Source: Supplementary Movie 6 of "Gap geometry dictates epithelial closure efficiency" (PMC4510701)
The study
The authors grow confluent sheets of MDCK (canine kidney epithelial) cells around PDMS stencils of defined shapes. Lifting the stencil leaves an undamaged gap whose edge has both inward- and outward-curving parts. They study how cells at the edge move and pull on the substrate, considering two mechanisms: cell crawling and contraction of an actomyosin cable along the edge. They call the edge positively curved where tissue protrudes into the gap and negatively curved where it is concave.

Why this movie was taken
It is a second, independent force measurement, alongside one on flexible micropillars. Cells sit on a continuous soft silicone substrate (about 8 kPa) coated with 20 µg/ml fibronectin, with 100 nm fluorescent beads on its surface to track deformation. Single panel: DIC image in grey, with red vectors showing substrate deformation; the beads are not shown. No drug treatment is mentioned. One image every 5 min, 49 frames. No clock or scale bar is visible in the frames examined; time since stencil removal is not stated.

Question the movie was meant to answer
Where and in what directions is the substrate deformed over time, and does this relate to the local shape of the gap edge?

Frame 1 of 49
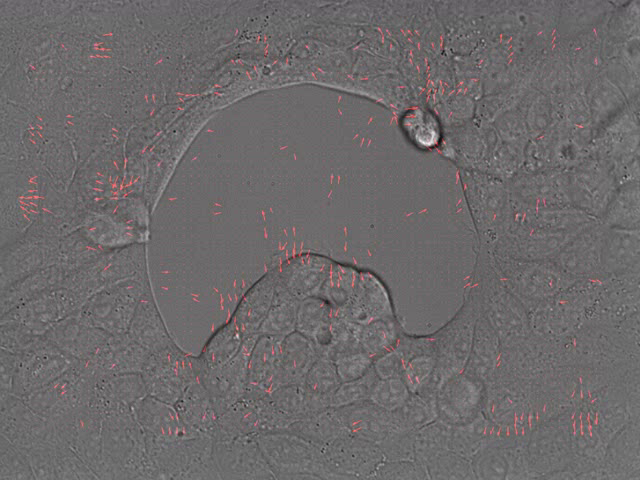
An MDCK sheet surrounds a fresh, cell-free gap on soft, fibronectin-coated silicone. Its cells are joined by cadherin junctions linked to actin and hold the substrate through integrin adhesions. From other work, such sheets close gaps in two ways. Rac- and Arp2/3-driven lamellipodia form new adhesions and pull the substrate backward, under the tissue, as the cell crawls forward. Alternatively, a myosin-II cable running from cell to cell shortens along the edge; where the edge is concave, its tension pulls the edge into the gap, whereas on a protruding edge the same tension would pull it back. This crescent-shaped gap tests both at once, with one convex tongue of tissue facing a long concave arc.

Closure is at an early stage. The tongue's cells are compact, with a thin fringe ahead of its crest that is probably an early lamellipodium. Much of the concave margin is smooth, and cells along its upper left lie stretched parallel to it, as expected under edge tension, though DIC cannot show a cable. Deformation clusters at the tongue's front, where many vectors point back into the tissue, consistent with crawling traction. Scattered vectors in the empty gap and distant sheet suggest considerable measurement noise, so the concave edge shows no clear pattern yet. A rounded cell on that edge may be dying or dividing.

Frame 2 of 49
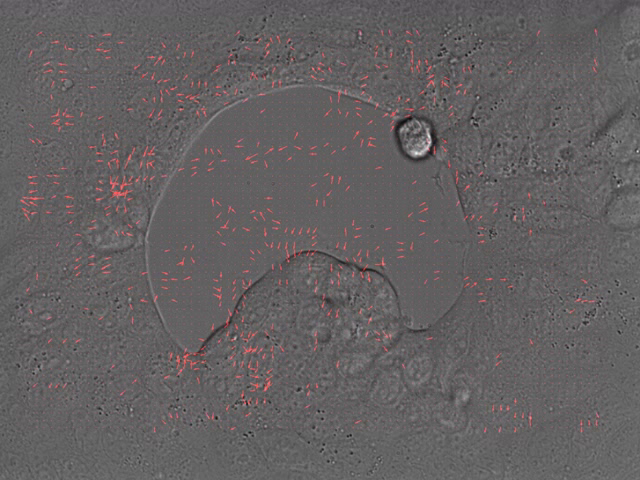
The tongue's front cells keep pulling the substrate back beneath themselves, the signature expected of crawling. The vectors just ahead of the crest now form a more coherent row, mostly pointing back toward the tissue. The crest has hardly advanced, so traction is clearer than net movement here; adhesions probably load the soft silicone before much forward motion results. Because the silicone is continuous, pulling at the edge can also strain the bare surface ahead, but the mixed directions farther into the gap still look largely like noise.

The right concave margin has moved slightly inward and stays smooth, with a faint process just below the rounded cell. Its few vectors are small but agree: nearly all point outward, into the tissue behind the edge, so cells here probably crawl too, even though the edge is concave; a cable acting alongside cannot be excluded. The rounded cell is more spherical and sits farther into the gap, still compatible with mitosis or extrusion. Focus has shifted, so the blurred cell borders do not indicate junction changes.

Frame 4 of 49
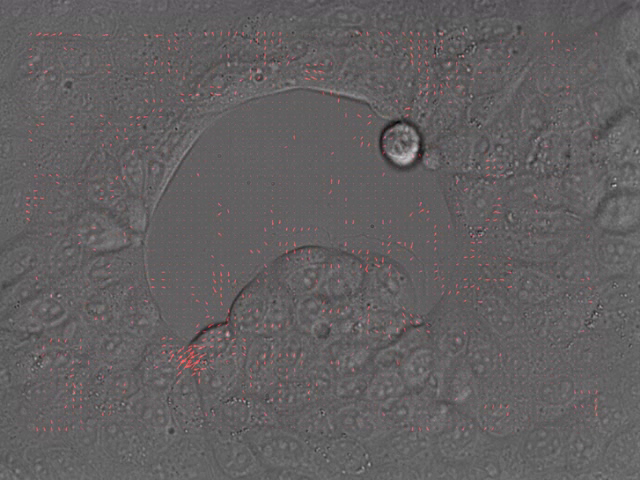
The tongue's front cells now commit to crawling. A broad, thin lamellipodium spreads beyond the crest's right shoulder and flank, having first appeared as a narrow fringe low on that flank, while the thicker cell bodies advance much less. Branched-actin growth probably drives this sheet ahead before new adhesions and myosin haul the bodies after it. The right concave margin also moves inward, so this horn of the crescent narrows from both sides.

The row of backward-pointing vectors ahead of the crest persists but is shorter. Vectors fade abruptly over the whole field in the last five minutes, under the sheet as well as in the bare gap, so part of this loss probably comes from the measurement, not from cells letting go.

Against that fall, the left corner stands out: a dense bundle has built up roughly in line with the tongue's adjoining edge, and vectors at its two ends seem to point toward its middle. A local contraction between neighbouring adhesions would pinch the silicone this way; a few strongly pulling cells or tension along the edge could supply it. The rounded cell remains spherical and at the margin, its fate unresolved.

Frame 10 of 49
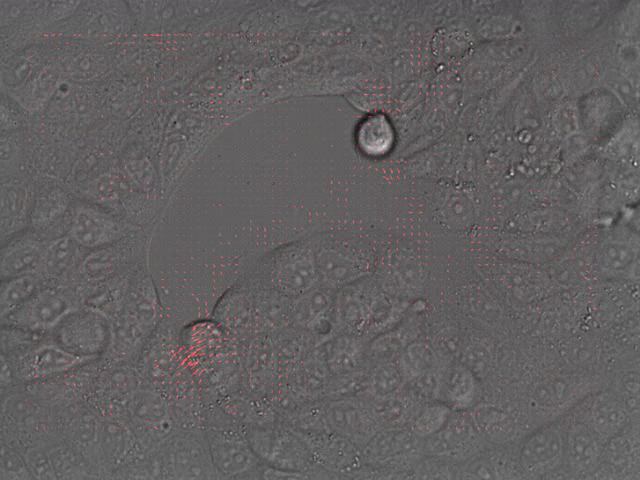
The tongue's cells are spreading and flattening as they crawl. The dark, steep rim of the crest has faded along its top and right shoulder, the nuclei look broader, and the crest has moved modestly into the gap. Its right lamellipodium meets a thin lamella from the opposing margin within the first five minutes, and by ten to fifteen minutes the lower part of the narrow horn is covered, although low contrast hides whether cadherin junctions have formed. Two crawling fronts converging probably explain why this side fills fastest. The left and upper arc stays smooth and creeps in only slightly, compatible with slow cable tension but not proof of it.

The left corner still strains the silicone most, now beneath a small, domed cell, suggesting sustained myosin pulling on stable adhesions. A fainter cluster appears beside the rounded cell, which remains spherical and shifts inward with the margin, without visible division. Elsewhere, vectors stay weak under the sheet and in the gap alike, so their fading ahead of the crest cannot be read as a loss of crawling traction there.

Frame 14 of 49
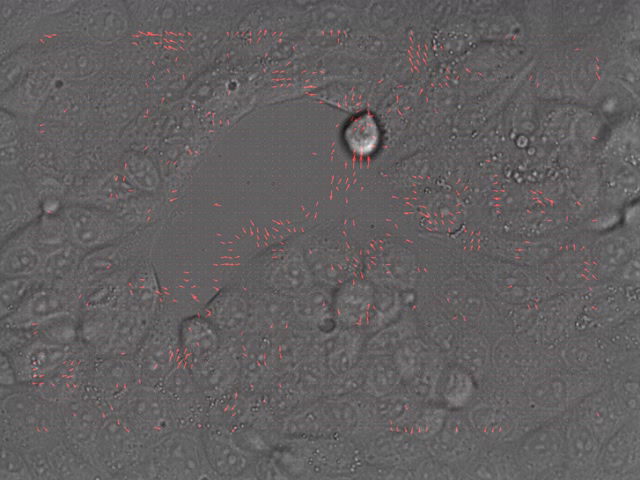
Traction is spreading from one hotspot to much of the moving edge. The left-corner bundle fades as its domed cell settles lower, so those adhesions have probably released, or the cell has relaxed. Along the tongue's front and left shoulder, deformation has returned and persisted, with many vectors slanting back toward the tissue beside a thin advancing lamella. That supports crawling traction, although an unknown vector scale prevents comparing strengths with the earlier row.

Where the narrow horn has filled, the new front between crest and rounded cell carries vectors running largely along it, strongest toward the rounded cell. Cable tension anchored by adhesions could cause this, as could neighbouring crawlers. Beside the rounded cell, which moves inward undivided, the edge now spans almost straight, as a taut cable would; the left arc advances slowly.

Within the tongue, one cell rounds up, possibly entering mitosis, which could locally alter adhesion.

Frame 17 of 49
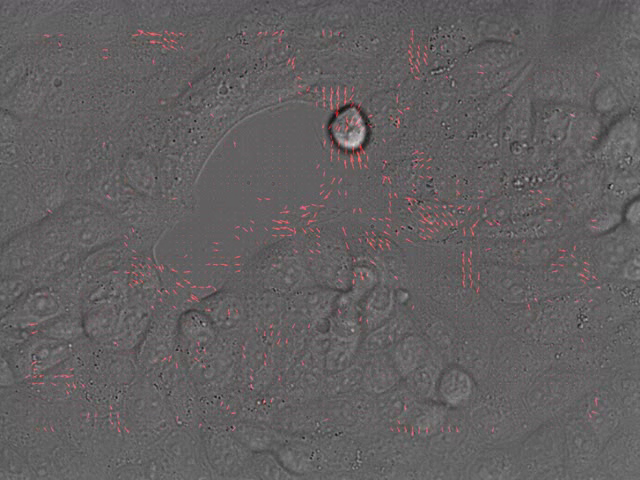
The substrate is now pinched toward the rounded cell from both sides: the vectors below it, already pointing at it, are joined by a growing row pointing back from the tissue above. I earlier favoured cable tension or neighbouring crawlers along the front there, but this convergence fits a local contraction better. The cell itself or neighbours contracting around it could cause it, although refraction by the dome might distort bead positions nearby. About 80 minutes of rounding without division makes simple mitosis less likely, and extrusion is one possibility.

At the tongue, deformation leaves the left shoulder and gathers where the crest meets the filled horn, with vectors there running largely along the edge, so this traction is not purely backward. Deeper in the former horn, aligned vectors strengthen, suggesting the joined tissue still pulls on its adhesions.

The left arc edges inward and develops a kink, and a new cluster of strain appears just behind it while the old corner bundle keeps fading. One cell there is probably gripping and advancing differently from its neighbours. The tongue's rounded cell now looks lobed, probably dividing.

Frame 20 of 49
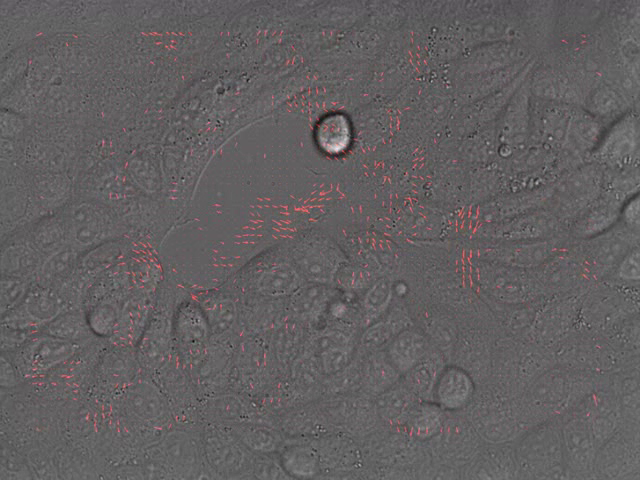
The cells at the tongue's front now strain the silicone along much of that side. The compact cluster at the crest lengthens into a persistent band reaching both the left shoulder and the former horn. Crawling through a thin lamella, whose faint edge appears ahead of the front near the rounded cell, could produce this. But many vectors lie along the edge, and some seem to converge near the front's middle, so contraction between neighbouring adhesions probably contributes too.

On the left, the cluster behind the lower arc has grown into a dense patch while the edge below the kink bows inward. It lies more than two cell widths from the first corner bundle, which stays weak, so different cells have taken over the load as the corner moved up. The upper arc still creeps in smoothly.

The rounded cell shifts further into the gap, undivided, as the pinch beneath it fades; that contraction was transient, or its adhesions released. In the sealed horn, strain now concentrates on either side of the seam.

The tongue's lobed cell has separated into two bodies, one flattening and one small and bright. Division remains the likelier reading, though the bright body could be dying.

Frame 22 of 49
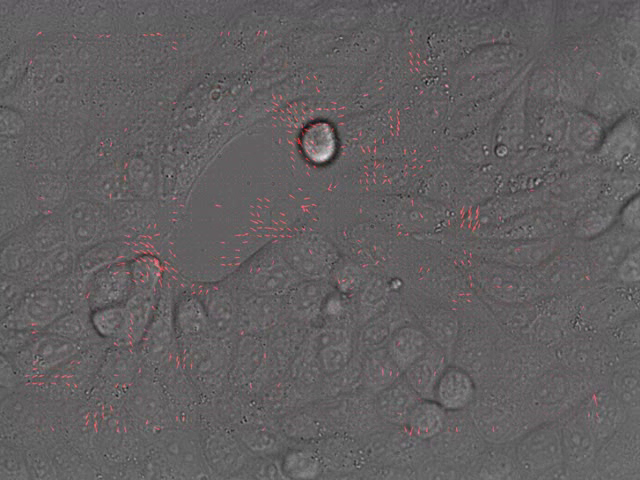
The gap is rounding off. The kink in the left arc has smoothed out, because the lagging edge below it caught up, mostly within the last five minutes. Tension along a continuous cable would erase such a kink, since it pulls hardest where the edge bends most sharply. A held-back cell finally releasing its adhesions and crawling could do the same. Close by, strain tightens into an intense spot around the small domed cell at the corner and extends along the adjoining edge, so this part of the margin probably still pulls on fixed adhesions while its neighbour advances. Just behind it a large cell has rounded up, probably entering mitosis, which could also change how this corner is held.

The crest's traction band shortens from the former-horn end as that front fills in, suggesting adhesions there unloaded. Strain instead builds above the still undivided rounded cell and around its gap-facing side, with many vectors slanting toward it. Its spread beyond the dome makes refraction alone unlikely and points to neighbours pulling. In the sealed horn, strain on one side of the seam has largely relaxed.

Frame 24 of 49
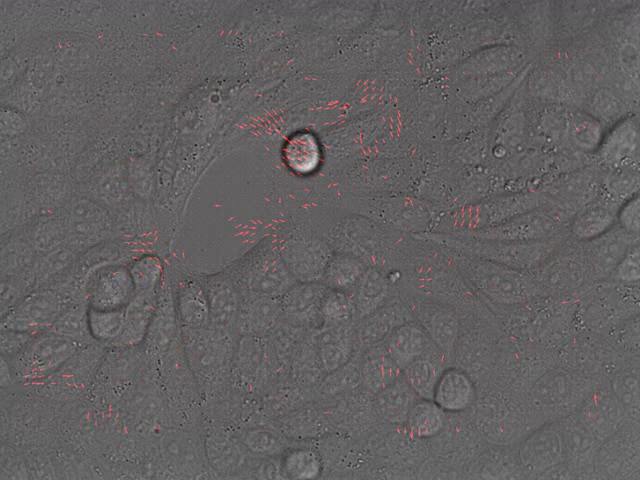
The cells around the rounded cell keep loading the substrate while other anchorage points unload. Strain above that cell tightens into a bundle slanting toward it and continues beneath the dome with nearly the same alignment. That continuity favours real pulling by neighbours over simple lens distortion, although vectors under the dome remain less trustworthy. The undivided cell moves inward with the upper end of the arc, but the vectors run largely across its path, so this is not straightforward backward crawling traction.

The left corner's intense spot fades within the last five minutes, consistent with adhesions releasing or myosin relaxing. The left arc barely advances. On the tongue, strain contracts from the left shoulder to a compact patch at the crest's right side, while the smooth front below still creeps in; weaker traction therefore need not mean stalled movement.

Inside the tongue, the two bodies left by the lobed cell both look flatter, supporting division, though their separation is not clear.

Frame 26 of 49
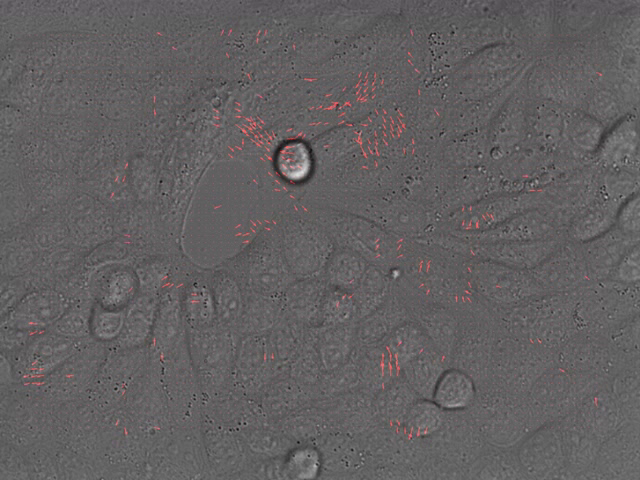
The gap is closing as a smooth oval, with much of its edge now concave. Its pointed left corner has rounded off as the left arc and the tongue's lower front both moved in. The strain there has nearly gone while the small domed cell beside it flattened and its outline faded, so the anchorage that had loaded there for about 50 minutes has probably released, letting the edge shorten across the corner.

The load now lies mainly around the upper right. The bundle above the rounded cell has lengthened and turned, and with a sparser row below the cell it runs roughly along the margin. Such tangential strain away from the dome fits a contractile edge pulling between adhesions better than purely backward crawling traction, though individual neighbours pulling could also produce it. A second field strengthens several cell widths behind the edge, so inner cells evidently strain the silicone too.

The crest's patch drops, then partly returns, suggesting intermittent crawling adhesion or noise. The rounded cell, still undivided, is carried slightly inward with its margin.

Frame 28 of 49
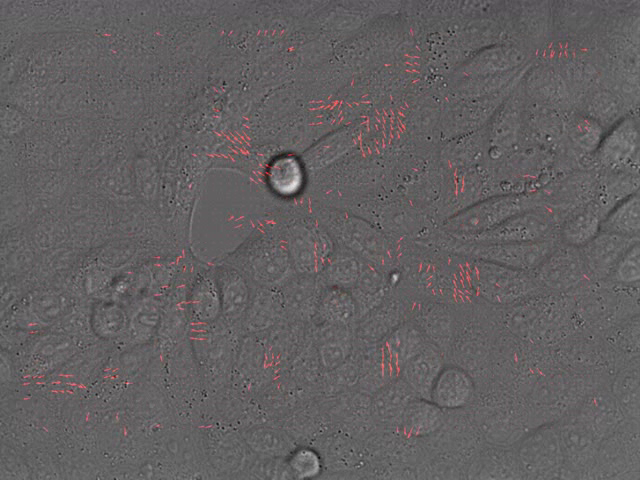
The gap keeps shrinking from several sides at once. The left and upper arcs move steadily inward and the rounded cell, still undivided, travels with its margin. The left arc and the tongue's lower front now run straighter and meet at a narrower corner, as they would if edge tension shortened cells between anchored points, though crawling could straighten them too.

Above the rounded cell, the long bundle shifts away along the upper arc, leaving a smaller cluster at the dome's gap-facing side while strain beneath the dome thins. The cells there are probably renewing their adhesions as the edge advances. Behind the dome, a neighbour now looks drawn out toward it, and the strain field deeper in the sheet strengthens, so the following tissue probably resists or helps move this margin.

The left corner regains only sparse strain. The large rounded cell just behind it loses its dome, mostly in the last five minutes, leaving lower bodies with small refractile material between them; it has probably divided, though death is possible. Inside the sealed horn, strain rebuilds, so the joined cells keep pulling. The crest's patch briefly widens, then shrinks back, so it shows no lasting trend.

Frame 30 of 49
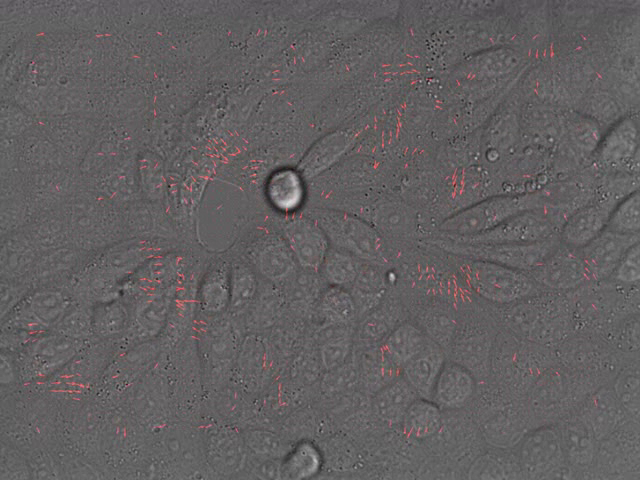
The sheet now closes in mainly from the tongue and the rounded cell's side, leaving a smaller, nearly elliptical gap while the left edge advances little. A thin, low-contrast layer fills the space between crest and dome, probably lamellae spreading over the substrate. The crest's strain patch almost disappears as this happens, so its adhesions have probably unloaded or turned over. The newly rounded edge is concave, a shape in which cable tension would assist closure.

The upper strain bundle spreads along the arc and part-way down its left side, with varied directions. That suggests load shifting between adhesions around the edge, but does not isolate a cable. Just outside the former left corner, strain rebuilds strongly beside the large cell that lost its dome shortly before. Its daughters or neighbours respreading could grip the silicone afresh, or tissue along the edge could be reloading adhesions there.

The still undivided rounded cell shifts toward the tongue with its stretched neighbour trailing. Strain farther behind it weakens markedly, so sustained resistance there is less likely than transient loading.

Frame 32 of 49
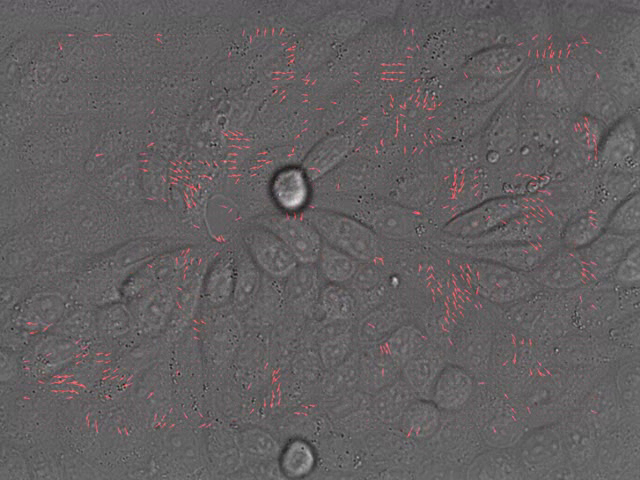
The sheet is now drawing a small, wholly concave gap shut. Its open area falls to roughly half or less within ten minutes, as the tongue and upper margin move in and the left edge follows more slowly. The right edge looks briefly angular, then rounds off, as cable tension would produce, though uneven lamellae filling in could do the same. The rounded cell no longer moves inward, so thinner neighbouring cells must be covering this last space.

Around the gap, the tongue's cells look drawn out and their borders converge on it, probably stretched by its closing margin. The upper strain gathers into a dense cluster at the gap's upper left, with a second group behind it, while the reloaded left-corner anchorage loses most of its strain in the last five minutes. Adhesions there probably release again.

In the sealed horn strain strengthens and spreads, and patches appear elsewhere in the sheet, so substrate loading is no longer tied mainly to the edge, though drift or noise may contribute.

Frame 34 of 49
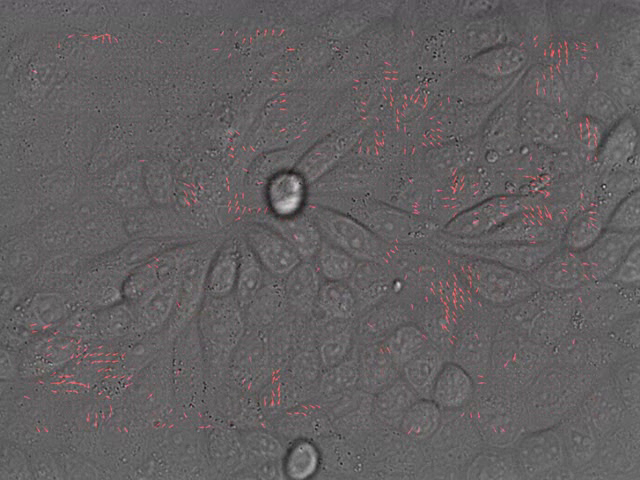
The sheet has almost closed its gap: the last concave opening shrinks, mostly from its right side, to a small patch about a fifth of its size ten minutes earlier, still bounded by a faint arc of edge on the left. Tongue and left-arc cell borders now converge on one point beside the rounded cell, as expected when a shrinking ring draws its cells together. A cable could do this, but so could lamellae spreading over the last space, and DIC cannot separate them.

The dense strain at the upper left drops sharply within the first five minutes, while an opening remains, so those adhesions were probably unloading during final closure rather than after it. In keratinocyte gaps over non-adhesive substrate, traction peaked around closure and then fell (PMC4309897). Only a small cluster remains between the closure point and the rounded cell, which shifts slightly toward it, still undivided. The sealed horn and several patches far from the closure stay strained, so either the sheet keeps pulling on its substrate or the measurement carries a persistent background.

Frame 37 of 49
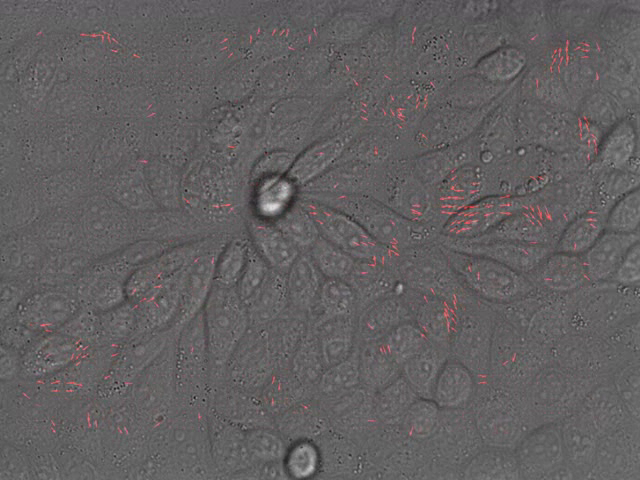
The sheet seals its last small opening within the first five minutes and then relaxes there, with no sign of the edge reopening. The dense pull at the closure site is down to a few vectors, and the strained patch behind the upper margin thins mostly in the first five minutes, so adhesions that served the moving edge are probably unloading. Cell borders still converge on the closure point, so shape recovers more slowly than traction.

The tissue keeps creeping into the former gap: the rounded cell, undivided, shifts further toward the left-arc side, and its trailing neighbour becomes shorter and broader, perhaps as its stretched rear lets go.

The sealed horn stays loaded. Its strain peaks after five minutes, then narrows onto spindle-shaped cells and lines up along their long axis, suggesting stress-fibre pulling between their ends, so this looks like real contraction. Several distant patches hold or swell, then fade largely together after five minutes, which makes part of the widespread strain I noted earlier more likely drift or noise.

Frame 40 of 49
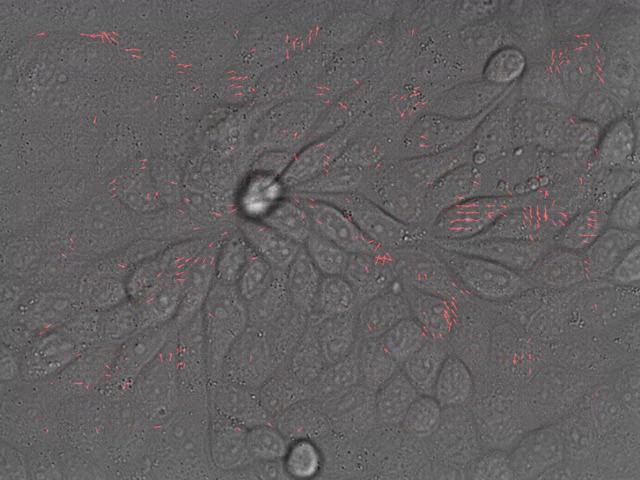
The healed sheet keeps shifting around the closure point rather than settling at once. The rounded cell, undivided, moves slowly toward the left-arc side, and tongue and upper-margin cells remain drawn out toward it. Its trailing neighbour stays tapered as the dome moves away, so its shortening may not have meant that its rear let go. Few vectors surround the dome, suggesting that junctional tension or neighbours' displacement carries it more than strong local traction. A small cluster behind the former crest tightens, marking an anchorage that still pulls.

In the sealed horn, one spindle cell holds its strain along its long axis, supporting stress-fibre contraction. Beside it, strain drops, then rebuilds across that axis, so loading is not uniformly aligned.

In the upper sheet, an almond-shaped cell draws in its pointed end and rounds up, mostly within the first ten minutes, probably entering mitosis, although detachment is possible. Scattered distant vectors come and go, consistent with noise.

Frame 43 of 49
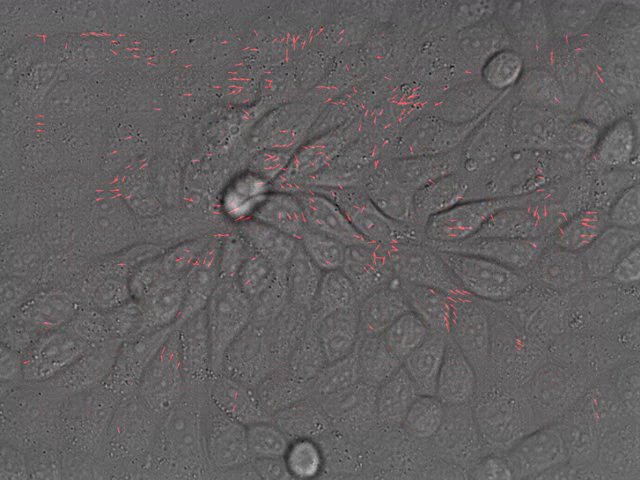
Cells around the closure site are pulling on the substrate again while the sheet still rearranges. Strain appears first below the rounded cell and on its trailing side, then spreads over about ten minutes into the tapered neighbours behind it. There many vectors lie roughly along the dome's direction of travel, toward or away from the left-arc side. The dome keeps moving that way, undivided, and its neighbours stay drawn out toward it. They are probably gripping the silicone as they are stretched or crawl after it, so I gave local traction too little weight last time.

In the sealed horn, the spindle cell's axial strain spreads briefly, then falls sharply, and the strain across that axis largely goes. Its stress fibres or end adhesions have probably relaxed. A neighbouring cell and the anchorage behind the former crest stay loaded, so release is local.

The newly rounded cell in the upper sheet stays round without dividing, still compatible with mitosis. Strain persists and tightens at one spot below it, but the late scatter across the upper sheet may be drift.

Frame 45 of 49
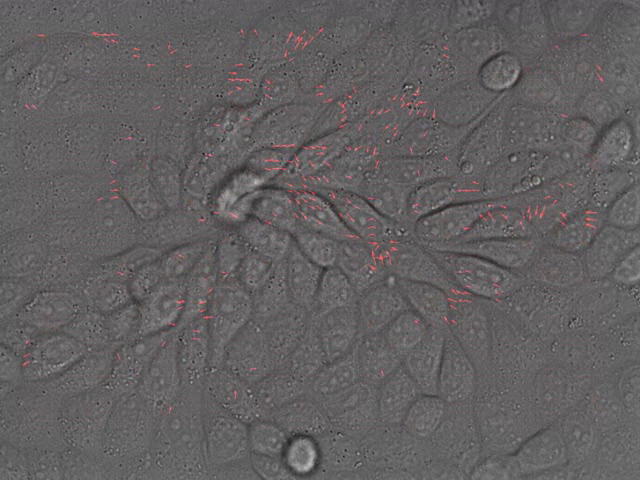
The long-rounded cell at the closure site is losing its dome, while the tapered cells behind it grip the substrate more coherently. It lengthens slightly at first, then mostly in the last five minutes becomes a lower, crescent-shaped body. It may be respreading between its neighbours, being squeezed by them, or collapsing as it dies; no daughter cells are clear.

In the trailing neighbours, scattered vectors organise within five minutes into parallel rows, then persist. Most point away from the dome, opposite to its recent travel. That polarity favours crawling traction, with actomyosin pulling the silicone rearward through adhesions, although the drawn-out cells could also be contracting toward an anchorage at their rear, where a tight cluster persists.

In the sealed horn, strain leaves one part of the spindle cells and rises in another, so loading redistributes locally. The newly rounded cell above remains undivided, while the tight spot below it loosens and nearby scatter fades, strengthening the case for noise there.

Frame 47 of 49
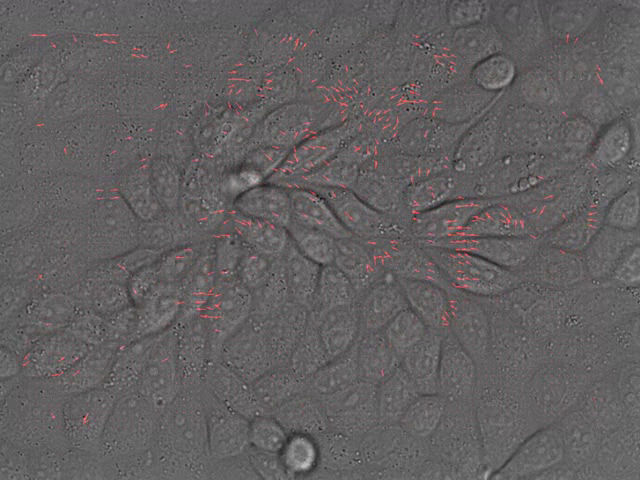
The sheet is closing over the long-rounded cell. Most of its crescent-shaped body disappears within the first five minutes, leaving a small, blurred bright remnant where the tapered neighbours' borders now meet in a sharp V. With no clear daughters and no matching flattened cell, extrusion or death now looks likelier than the respreading I suggested, though part of it may lie thinly beneath its neighbours.

The trailing cells' parallel strain first gathers close behind the remnant, then thins and loses alignment. Their grip was therefore transient, perhaps easing as the obstacle between them shrank, so my case for sustained crawling traction there weakens.

In the sealed horn, a dense band of strain appears across several adjacent spindle cells within five minutes and persists, its vectors roughly along their long axes. These cells probably contract stress fibres together, or share load through junctions. The tongue's left side gains a smaller cluster, whereas the upper sheet's mixed vectors may be noise. The newer rounded cell there remains undivided after about 35 minutes, still compatible with mitosis.

